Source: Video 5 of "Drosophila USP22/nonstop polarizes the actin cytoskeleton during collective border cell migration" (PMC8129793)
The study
The authors test what the deubiquitinating enzyme nonstop (not, the Drosophila USP22) does in collective border cell migration. In the normal process, a small cluster of cells leaves the epithelium at the anterior end of the egg chamber and moves between the germline cells to the anterior border of the oocyte.

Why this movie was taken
It is one example of an egg chamber with not1 (amorphic allele) MARCM clones, to compare with a control movie. Homozygous not1 cells carry nuclear GFP, and clones can also include other follicle cells. F-actin is labelled by LifeAct-GFP under slbo, which is expressed in border cells. Both labels are GFP and appear together in one greyscale channel. Single panel, cultured egg chamber, anterior apparently to the left; confocal, 20x, probably a maximum projection of 16-20 planes 2.5 µm apart. The printed clock runs 0 to 245 min over 50 frames, about 5 min per frame (the methods say 3 min). Scale bar 50 µm.

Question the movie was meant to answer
How does a cluster with not1 cells behave over time, in its position and shape, the arrangement of its cells, and where its actin protrusions form?

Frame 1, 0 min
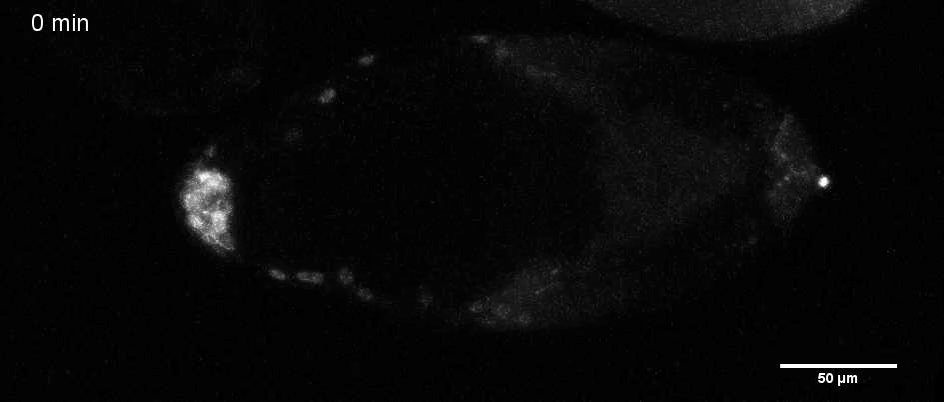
The border cell cluster still sits at the anterior tip of the egg chamber, before any visible invasion of the germline. Normally, a pair of polar cells uses JAK/STAT signalling to recruit about four to eight neighbouring follicle cells. These switch on slbo, round up around the polar cells, detach, and squeeze between the nurse cells toward growth factors from the oocyte. The leading cell extends an actin-rich protrusion, while E-cadherin and cell polarity hold the group together. The experiment asks which of these steps falter when cells lack nonstop.

Here the cluster forms a dome about 35 µm across the chamber, following the anterior curve, with a nearly flat face against the unlabelled nurse cells and no clear forward protrusion. One side tapers to a point along the epithelium. Rounded bright patches are probably not1 nuclei, but LifeAct shares the channel, so the mutant cells cannot be counted confidently.

GFP nuclei strung along the nurse cells show that the clones probably include other follicle cells. Fainter signal marks follicle cells nearer the oocyte and at the posterior pole. The thick main epithelium has probably already drawn back close to the oocyte, and the faintly visible oocyte is about 65-70 µm long; in normal cultured chambers most clusters detach when it is 50-70 µm (PMC9519887). This cluster is therefore at the late end of normal, though one frame cannot show that it is stalled.

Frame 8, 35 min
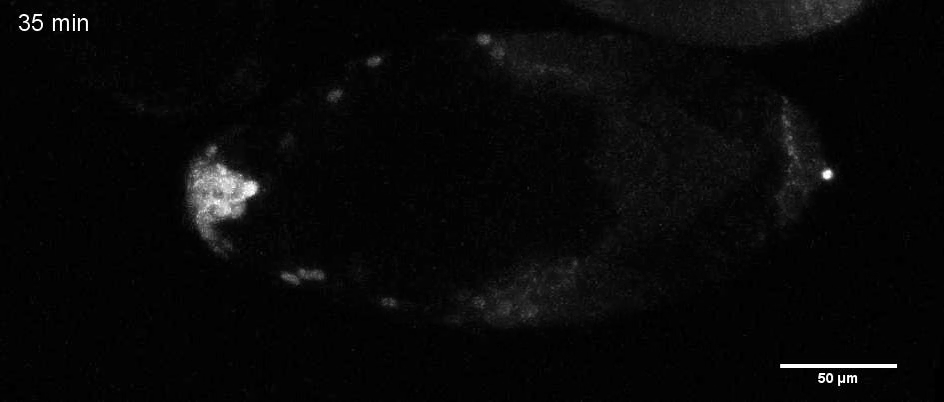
The border cells have begun pushing between the nurse cells, but the cluster has not left the anterior epithelium. By 10 min a short protrusion reaches from one side of the front face; by 20 min the projection sits nearer the middle. By 25 min a blunt, rounded bulge occupies the front, and by 30 min a small extension appears beside a bright, rounded body. That body, or a similar one, forms the tip at 35 min. It is nucleus-sized, so it may be a not1 nucleus carried forward in the leading cell, although dense F-actin would look similar.

The front has gained roughly 10 µm while the rear still hugs the anterior tip, making the flat dome a wedge. So far the cluster is stretching more than travelling. Cells trailing along one side probably retain epithelial attachments. Protrusions favour the oocyte-facing side, so these cells can still make forward actin extensions; slow detachment is also a normal stage, so this alone does not reveal a not1 defect.

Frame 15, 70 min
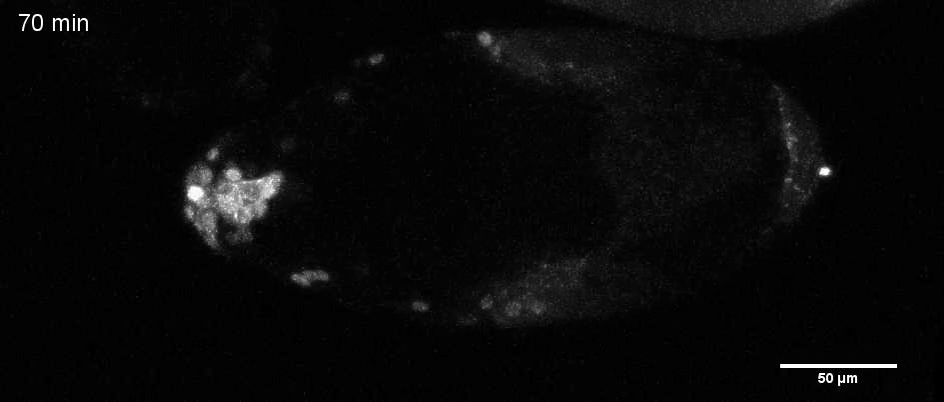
The border cells are beginning to separate from the anterior epithelium, but several labelled cells stay behind. The leading edge extends about 7 µm by 45 min, tapering to a point, then blunts into rounded lobes and gains almost nothing until 60 min. By 70 min a tapered protrusion leads again from one side of the front, about 10 µm beyond its 35 min position. A narrow, incomplete gap appears behind the main group, so its rear may be starting to let go, perhaps through contraction and loosened adhesion, but labelled material still bridges it.

The cells at the anterior tip now stand apart as rounded bodies. They may be follicle cells that normally stay there, or border cells that failed to detach; the shared GFP label cannot tell, and in the study's control movie labelled cells also remain at the tip. One becomes very bright from 60 min, as does one at the leading edge, possibly as nuclei round up or move into the imaged planes. Two rounded bodies at the flanks of the main group suggest loose packing, but one interval does not establish that not1 weakens cohesion. Protrusion still favours the oocyte side.

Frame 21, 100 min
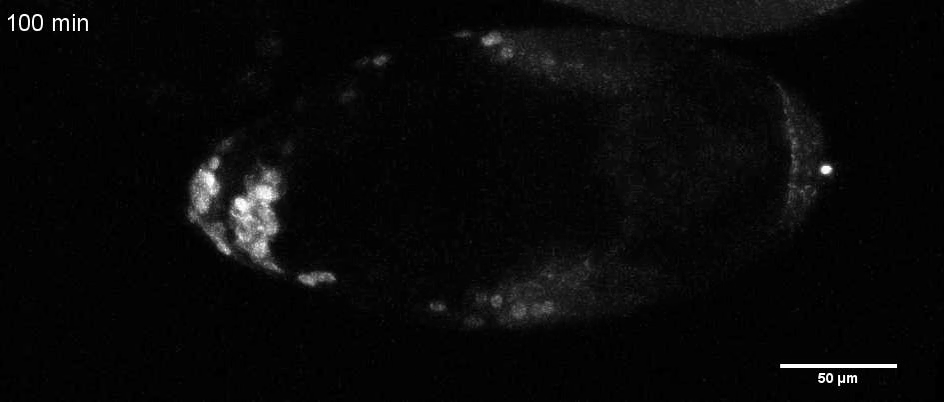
The border cells have spent this half hour tumbling and rearranging rather than advancing. The forward protrusion of 70 min becomes a blunt lobe that gains about 3 µm by 85 min, then falls back. By 100 min the group is a band about 45 µm across and 20 µm deep, its leading edge no farther forward than at 70 min. The incomplete gap behind it stays bridged until 90 min; only from 95 min is the group clear of the several labelled cells at the tip.

The cells also change places. A bright, nucleus-sized body at the leading edge at 80-85 min probably drops back about 7 µm, while another, on the midline flank at 75 min, travels about 13 µm along the rear toward the side epithelium by 100 min. Losing the front position this way suggests that no cell keeps the lead. Normal clusters also rotate and exchange neighbours at times (PMC5382290), so tumbling alone does not reveal a not1 defect.

One end of the band tapers along the epithelium from 95 min, either a side-directed protrusion or a remaining attachment under tension. Competing pulls by cells at opposite ends would stretch the group this way, though nurse-cell packing could also steer it. The bright cell at the tip dims and brightens, which may only mean that its nucleus moves between imaged planes.

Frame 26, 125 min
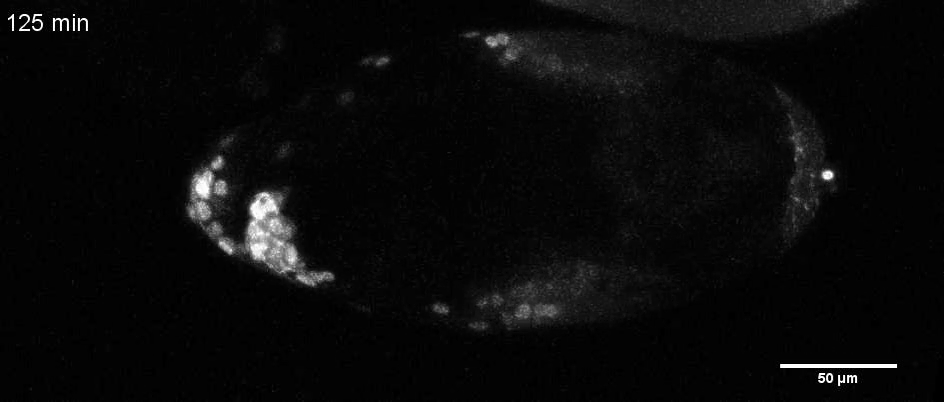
The border cells pull into a tighter group and turn as a body, shifting toward the side of the egg chamber more than advancing between the nurse cells. Between 100 and 110 min the group rotates by roughly 25 degrees: its midline end begins to swing toward the rear, and its side end moves forward along the epithelium. By 110 min a cell body has moved into the taper seen at 100 min, and by 125 min that end abuts two labelled follicle cells, whose overlapping nuclei have stayed in place. The side protrusion has therefore probably pulled the group along the epithelium.

The midline end draws in by about 10 µm, and the rear moves roughly 7 µm away from the tip. Cohesion is not simply lost: a bright rounded cell juts from the rear at 105-110 min, with a short, thin spike beside it pointing back toward the tip, and is back in the group by 115 min. Fine fibres and curved outlines, probably cortical F-actin, suggest contraction. No clear protrusion points between the nurse cells; the faint extension at the midline end by 125 min could be a weak protrusion or a dimly labelled cell.

The cells at the tip have resolved into separate nucleus-sized bodies and do not follow, which fits epithelial cells staying put, though failed border cells remain possible.

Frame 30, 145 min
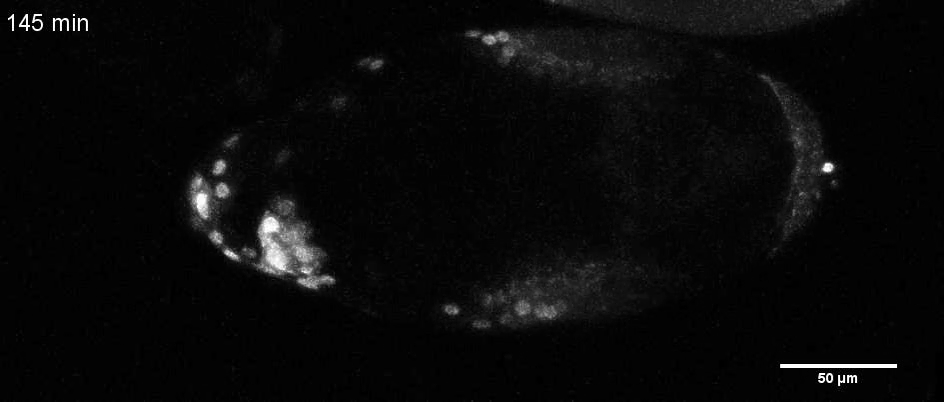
The border cells are moving again, but along the side of the egg chamber instead of down the central path between the nurse cells. The rear shifts about 5-6 µm from the tip and the leading edge about 8 µm toward the oocyte, while the two overlapping follicle-cell nuclei stay fixed, so the group slides past them. A thin line of signal still hugs the epithelium beneath the rear, fitting residual adhesion or traction there.

The slow turn of the group continues. The bright cell that led the midline end swings inward and by 145 min lies at the rear, while cells from the side end now lie toward the oocyte. Tumbling has thus exchanged which cells face front and back, with contraction perhaps drawing them closer. The turn leaves a dim, round, nucleus-sized body slightly apart at the midline side, probably a weakly labelled cell; another dim body lags behind. The front becomes lobed, without a dominant protrusion; lobes shared among cells could mean poor leader coordination, possibly from loss of nonstop. The tip cells rearrange but do not follow.

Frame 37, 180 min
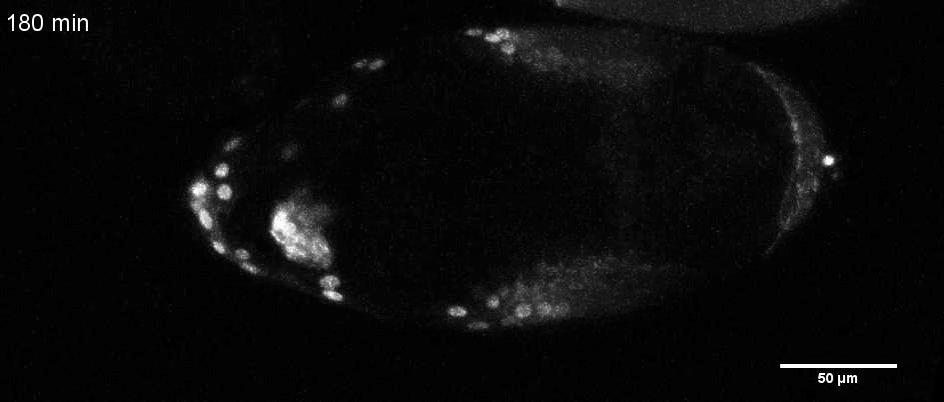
The border cells finally let go of the side epithelium and swing back toward the middle of the chamber, between the nurse cells. At 170 min a small labelled body still joins the group's side to the follicle layer. It draws in by 175 min, and by 180 min a dark gap of several micrometres separates the group from the epithelium. Quick release after a long hold would fit contraction pulling residual adhesions free, though force is not seen and thin or unlabelled links could remain.

The rear moves about 5 µm from the tip and the front a net 3 µm or so, after reaching a little farther at 165-175 min, so the release moves the group sideways more than forward. As it swings, the group turns back by some 10-15 degrees, but the bright cell stays at the rear. The dim midline cell merges with the group, arguing against simple loss of cohesion. Bright, curved outlines line the rear and side, probably cortical F-actin mixed with nuclei, whereas the oocyte-facing side is faint, without a clear leading protrusion. Poor front-rear polarity from not1 is plausible.

The other dim body stays by the epithelium. The two follicle-cell nuclei that overlapped come apart, and both cells are left behind.

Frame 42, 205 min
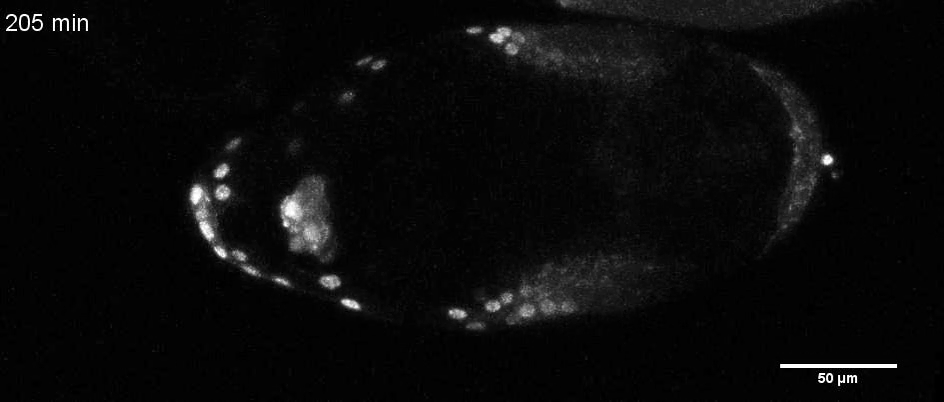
The border cells are still compacting and turning between the nurse cells rather than migrating. The rear draws in by about 4 µm while the oocyte-facing edge gains essentially nothing, leaving the group about 30 µm across the chamber and 20 µm deep. The dimmer end pushes several µm toward the midline as a rounded lobe, and the gap from the side epithelium persists, so the release has held.

The clearest actin protrusion now points backward: a rear point appears at 185 min, and a sharp spike about 5-6 µm long extends toward the anterior tip at 195 min, then shrinks by 200 min, leaving small bright spots. It could be a fibre retracting from a last adhesion to the tip cells, or a misplaced protrusion. The study's control movie is reported to place about a third of its protrusions at the back, so one rear spike is not abnormal; the lack of a forward protrusion to match it is more telling. Beside it lies the bright round body that swung to the rear by 145 min, probably a not1 nucleus, which would place at least one mutant cell at the rear. The dimmer cells may be non-mutant, or deeper.

In the follicle layer, the pair of cells left behind separates as the flatter one slides about 8 µm posteriorly. A bright, spindle-shaped body appears along the epithelium between them and the tip cells at 200-205 min, so the layer is not static.

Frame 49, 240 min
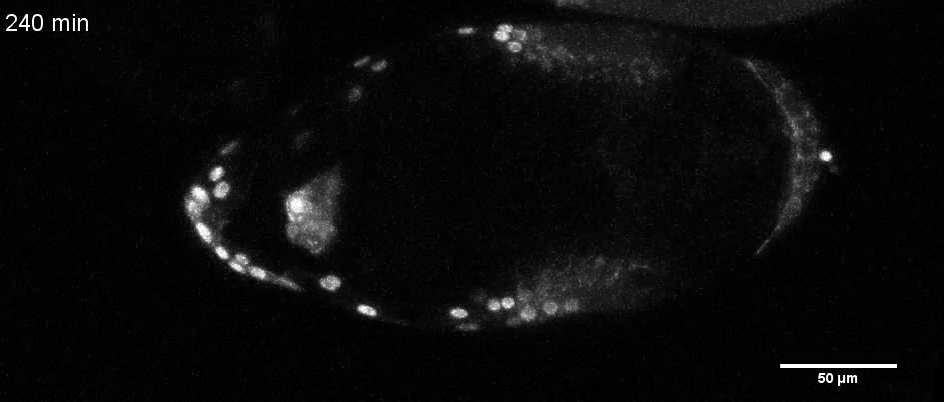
The border cells remain nearly stalled between the nurse cells, because their protrusions keep changing side without pulling the group along. At 210 min the group carries points at both ends of its oocyte-facing edge, one a thin spike toward the side follicle layer, plus a short rear point. By 215 min these have gone, leaving two rounded lobes. A blunt lobe bulges toward the oocyte at 220-225 min and is withdrawn by 230 min; by 240 min a faint taper extends about 5 µm obliquely toward the oocyte from the midline end. The rear gains only about 2 µm, so the cells change shape more than they travel. Short-lived, competing protrusions suggest poor leader selection, possibly from loss of nonstop; resistance from nurse cells could look similar.

The bright round body, probably a not1 nucleus, stays at the rear, and the group stays whole.

A cell left along the anterior epithelium extends a tapered process along it, reaching about 30 µm by 220-225 min and ending near the rounder of the two follicle cells left behind. Its tip then recedes about 8 µm by 240 min. With faint fibres that run inward from the tip cells, and probably LifeAct-labelled, it hints that some of these are slbo-expressing cells that failed to join, though stretching follicle cells could look similar. The flatter follicle cell slides another 6 µm posteriorly.

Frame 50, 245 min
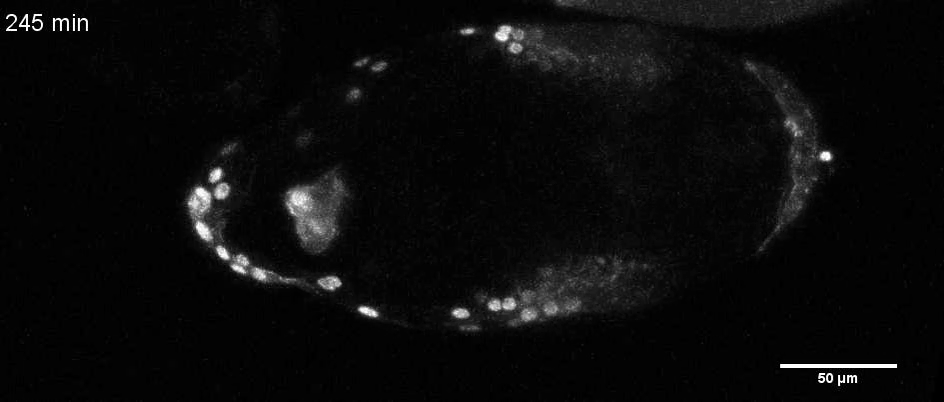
The border cells end the movie still between the anterior nurse cells, changing shape with almost no net migration. Over these 5 min the side-facing lobe draws in its rear edge by about 4 µm and bulges 1-2 µm toward the oocyte, probably by cortical contraction. The oblique midline taper persists without lengthening, so the two ends still share the front with no clear leader. The bright rear body, probably a not1 nucleus, keeps its place.

Along the anterior epithelium, the tapered process grows again by about 6-8 µm and reaches the rounder follicle cell, whose nucleus stays put. The left-behind cell therefore extends and retracts like an active cell, though along the epithelium.

After 245 min the cluster's rear is only about 40 µm from the tip, with most of the path to the oocyte still ahead. The cells protrude and mostly stay together, but do not sustain forward movement. Loss of nonstop could explain this, but the egg chamber has not measurably lengthened since 0 min, whereas normal oocytes in culture keep growing (PMC9519887), so poor chamber growth could also have slowed the cells.

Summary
Border cells form around polar cells, loosen from the epithelium, and squeeze between nurse cells toward the oocyte; this takes forward protrusion, cohesion and rear release. Here the cluster starts at 0 min as a flat-faced dome at the anterior tip. It pushes a front between the nurse cells by 35 min, begins separating at 70 min and is clear of the tip cells from 95 min, leaving labelled cells behind. From 75 to 145 min it spreads sideways and tumbles: a leading body drops back, the group turns, and the cell at its midline end becomes the rear. By 145 min it has shifted along the side follicle layer, and by 180 min it lets go and swings back between the nurse cells. From 205 to 245 min it changes shape with little travel. Overall the rear moves roughly 40-45 µm and the front about 45 µm, or 0.2 µm/min. That is short of the normal 3-4 h for the whole journey (PMC5382290), but no slower than the study's control movie, whose front advances about 50 µm in 340 min by its own clock. The cells can protrude and detach but do not sustain directed migration.

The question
The movie answers partly. Position is clear: the cluster detours and ends well short of the oocyte (0, 95, 145, 245 min). Its shape goes from dome to wedge, band and compact body. The cells exchange positions as the group tumbles (75-145 min), but the main group stays together, so severe loss of cohesion is not seen. Protrusions are brief and change place: forward at 10-70 min, along the side epithelium at 95-100 min, rearward at 110 and 195 min, at both ends at 210 min, oblique at 240-245 min. The control cluster instead keeps one long forward protrusion and a straight central path, so lost leadership and direction, not speed, separate the two movies. Cells left at the tip and a lasting rear link also occur in the control. The shared GFP channel hides which cells are mutant and which protrude. This chamber does not lengthen in 245 min while the control grows about 5%, so poor growth could contribute; attributing the behaviour to not1 needs more chambers.

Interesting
1. The cluster travels along the side follicle layer, then releases by 180 min. It may have kept epithelial adhesion that contraction finally broke. The detour is certain; the mechanism is a guess. Imaging E-cadherin and myosin in separate colours, with laser cuts at the contact, would test it.

2. A cell left along the anterior epithelium extends a process of about 30 µm by 220-225 min, withdraws part of it by 240 min and extends again, while a flat follicle cell slides posteriorly. It could be a failed border cell or an ordinary stretching follicle cell. The process is clear; the identity is uncertain. Staining for Slbo, Eya and the polar-cell marker FasIII, plus lineage tracking, would distinguish them.

3. A bright round body, probably a not1 nucleus, starts at the midline end of the group (115-125 min), is carried to the rear by 145 min as the group turns, and stays there to the end. Mutant cells may lose the competition for the lead, or tumbling may shuffle all cells alike; depth or reporter level could also make it look distinctive. Confidence is low. A red nuclear clone marker with LifeAct-GFP, scored across many mosaic clusters, would test it.

